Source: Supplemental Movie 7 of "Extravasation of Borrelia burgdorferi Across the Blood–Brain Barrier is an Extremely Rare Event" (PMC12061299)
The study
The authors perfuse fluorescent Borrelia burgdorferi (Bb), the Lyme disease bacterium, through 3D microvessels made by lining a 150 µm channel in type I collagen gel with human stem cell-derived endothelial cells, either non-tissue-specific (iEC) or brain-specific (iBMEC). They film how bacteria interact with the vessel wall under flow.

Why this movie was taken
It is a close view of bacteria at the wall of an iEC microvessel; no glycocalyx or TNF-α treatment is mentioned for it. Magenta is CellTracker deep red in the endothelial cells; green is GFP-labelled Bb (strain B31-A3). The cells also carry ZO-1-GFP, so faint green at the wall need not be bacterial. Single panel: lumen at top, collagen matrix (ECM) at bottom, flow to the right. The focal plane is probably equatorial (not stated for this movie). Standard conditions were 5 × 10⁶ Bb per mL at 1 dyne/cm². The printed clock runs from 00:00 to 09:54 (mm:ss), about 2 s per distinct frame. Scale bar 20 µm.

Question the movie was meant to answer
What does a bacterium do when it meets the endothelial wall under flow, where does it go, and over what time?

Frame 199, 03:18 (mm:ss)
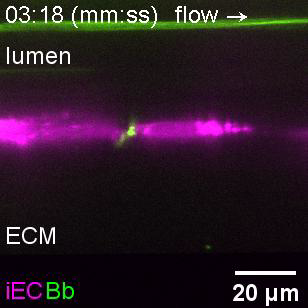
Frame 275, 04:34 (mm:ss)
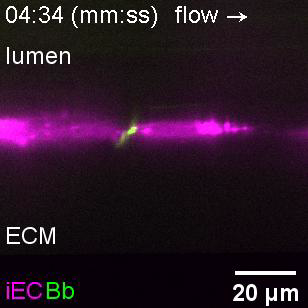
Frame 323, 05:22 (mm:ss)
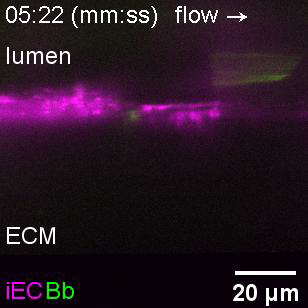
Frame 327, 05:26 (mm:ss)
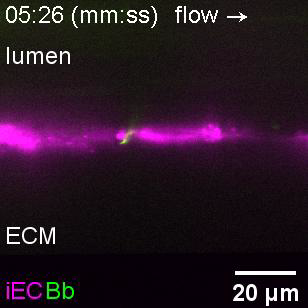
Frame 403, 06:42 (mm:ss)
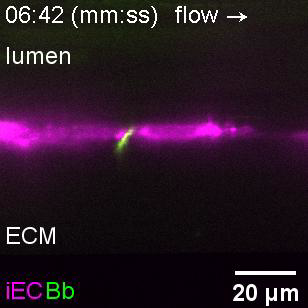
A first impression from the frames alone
Length bookkeeping suggests the front was already in collagen, so the long hold may be limited by release of the rear, not by entry. Seen: after exit about 17 µm of body is resolved (10 µm sharp plus a 7 µm dim tail at 08:34; about 17 µm at 09:23). During the last minutes of the hold only roughly 10 µm is visible, with its upper end just within the layer and its lower end 3-4 µm below the cells. When the upper end slides down at 08:16-08:19, the lower bright end stays put and GFP appears at once beneath the downstream iEC. Inference: several micrometres of leading body probably already lay out of plane, bent under the cells. Most of the wait would then come after penetration, with the trailing end gripped by the cell margin, adhesins or basal matrix. This would move the rate-limiting step from opening the barrier to letting go of it.

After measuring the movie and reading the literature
Lyme bacterium pauses half-through, then bursts out
In one filmed crossing, a Lyme bacterium spent about six minutes at the vessel wall, then about two more with roughly a third of its visible body already in the gel, and left in about five seconds; a similar slow-middle, fast-end escape was measured in living mice in 2008.

The first reader saw that a spirochete held in the vessel wall looks shorter than when free, and proposed that its front was already in collagen, so that the long wait was for the rear to let go. This is one bacterium and one crossing. No z-series covers the last two minutes and no mutant was filmed, so the cause of the hold is untested.

The shortfall is real: 15-18 µm free, about 10-12 µm projected while held. For the earlier hold, tilt explains it best. At 5:09-5:30 the operator swept focus. The sharp part of the body slides along a slanted line through the wall as the plane changes; with depth estimated from vessel curvature, the path is about 15-17 µm, close to the whole body (inference). The plane in which the bacterium later emerged held no green below the cells in 4 of 4 frames, while the same zone is bright in 6 of 6 frames after exit. So a long front was not lying in that plane then. The sweep says nothing about other times.

The reader is more nearly right about the end. At 6:00-6:05, with focus unchanged, the lower end steps to about 4 µm below the cells and the below-layer share of GFP rises from about 0.1 to 0.38, staying there about 130 s. That is earlier than the caption's 'approximately 8 minutes' for ECM entry; Figure 2c at 7:52 shows the same posture. Sustained visible emergence divides the wait about 73% before and 27% after, against 'most of the wait follows penetration'.

Some measurements pull the other way. In 144-194 the share below the local layer is 0.36, and in 28-60 the tip reaches 3.0 µm. The sweep suggests this is the slanted body seen from a shallow plane, but brief earlier emergence is not excluded. In the late hold 18-26% of the light is uncounted, so 2-4 µm could be hidden under the tip.

Exit takes 4-5 s. The region under the downstream cell is at background until 8:16, then fills at about 2.8 µm/s as the rear slides down. Seconds before, the below-layer share dips once to 0.21 and the front then leaves in a new direction. That fits path search as well as a gripped rear, and the movie cannot separate them.

Intravital imaging in 2008 already measured fast-slow-fast escape ending in a burst and proposed partial adhesion of the middle or rear; a 2024 study called egress rate-limiting. What remains is one more case, with a timing correction.

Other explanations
1. Several µm of front already hidden under the cells through the whole hold (first reader). For: length shortfall; 0.36 share in 144-194. Against: exit plane empty in 4 of 4 sweep frames; region right-below at background until 8:16, although the same region does show an out-of-focus body at 502-509. The sweep tests only 5:09-5:30. For 6:05-8:16, an extra 2-4 µm plunging steeply under the tip is not excluded. Probability 0.15-0.2 for the whole hold.
2. Last 130 s limited by matrix ahead of the front, not by a gripped rear. For: one dip of the below-layer share to 0.21 at 492-494, the only run beyond 4 robust SD in 366-497, after which the front leaves to the right. Against: one dip, one event; rear and front move in the same seconds. Probability 0.35.
3. Motor pause without any holding structure: untested, 0.2.
4. Focus artefact makes the 6:00 step. Against: magenta pattern unchanged across 331-509; upper haze falls as lower rises. 0.05.
5. Green below the layer is ZO-1-GFP. Against: it leaves with the bacterium. Below 0.03.

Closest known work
Nearest: PMC2408724 (opened). 4D intravital imaging of B. burgdorferi in mouse venules measured the percentage of each body beyond the endothelium. Example: 41% out in the first 2 min, 16% in the next 16, 43% in the last 2; mean escape 10.8 min; final 'burst'; slow middle phase attributed to partial adhesion of the middle or lagging part. Same: partly out, hold, sudden exit, same release idea. Differs: in vivo, true 3D, 30 emigrating bacteria; there the long wait has much of the body out, here most precedes sustained visible emergence. Left as new: only one further case, in an engineered iEC vessel at 1 s sampling, and the caption timing.
PMC11792520 (passages): monolayers; cellular egress called rate-limiting; endpoint, transcellular.
PMC4686178 (passages): P66 in transmigration; cites the 11 min escape.
PMC7434897 (passages): Leptospira reverse more with one end in gel.
PMC10434219, PMC2542414: search only, not opened.

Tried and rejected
First tracking failed for early frames (over-strict filter); replaced by fixed-zone and sharp-segment measures. Comparing 'green below the layer' across focal planes was rejected: shallow planes read high because the wall sits higher there. Green above the layer as proof of a luminal tail was rejected: it can be slanted body. Skeleton length alone ignores tilt. 'Backs up before each step' was tested with a 4-SD dip search and dropped.

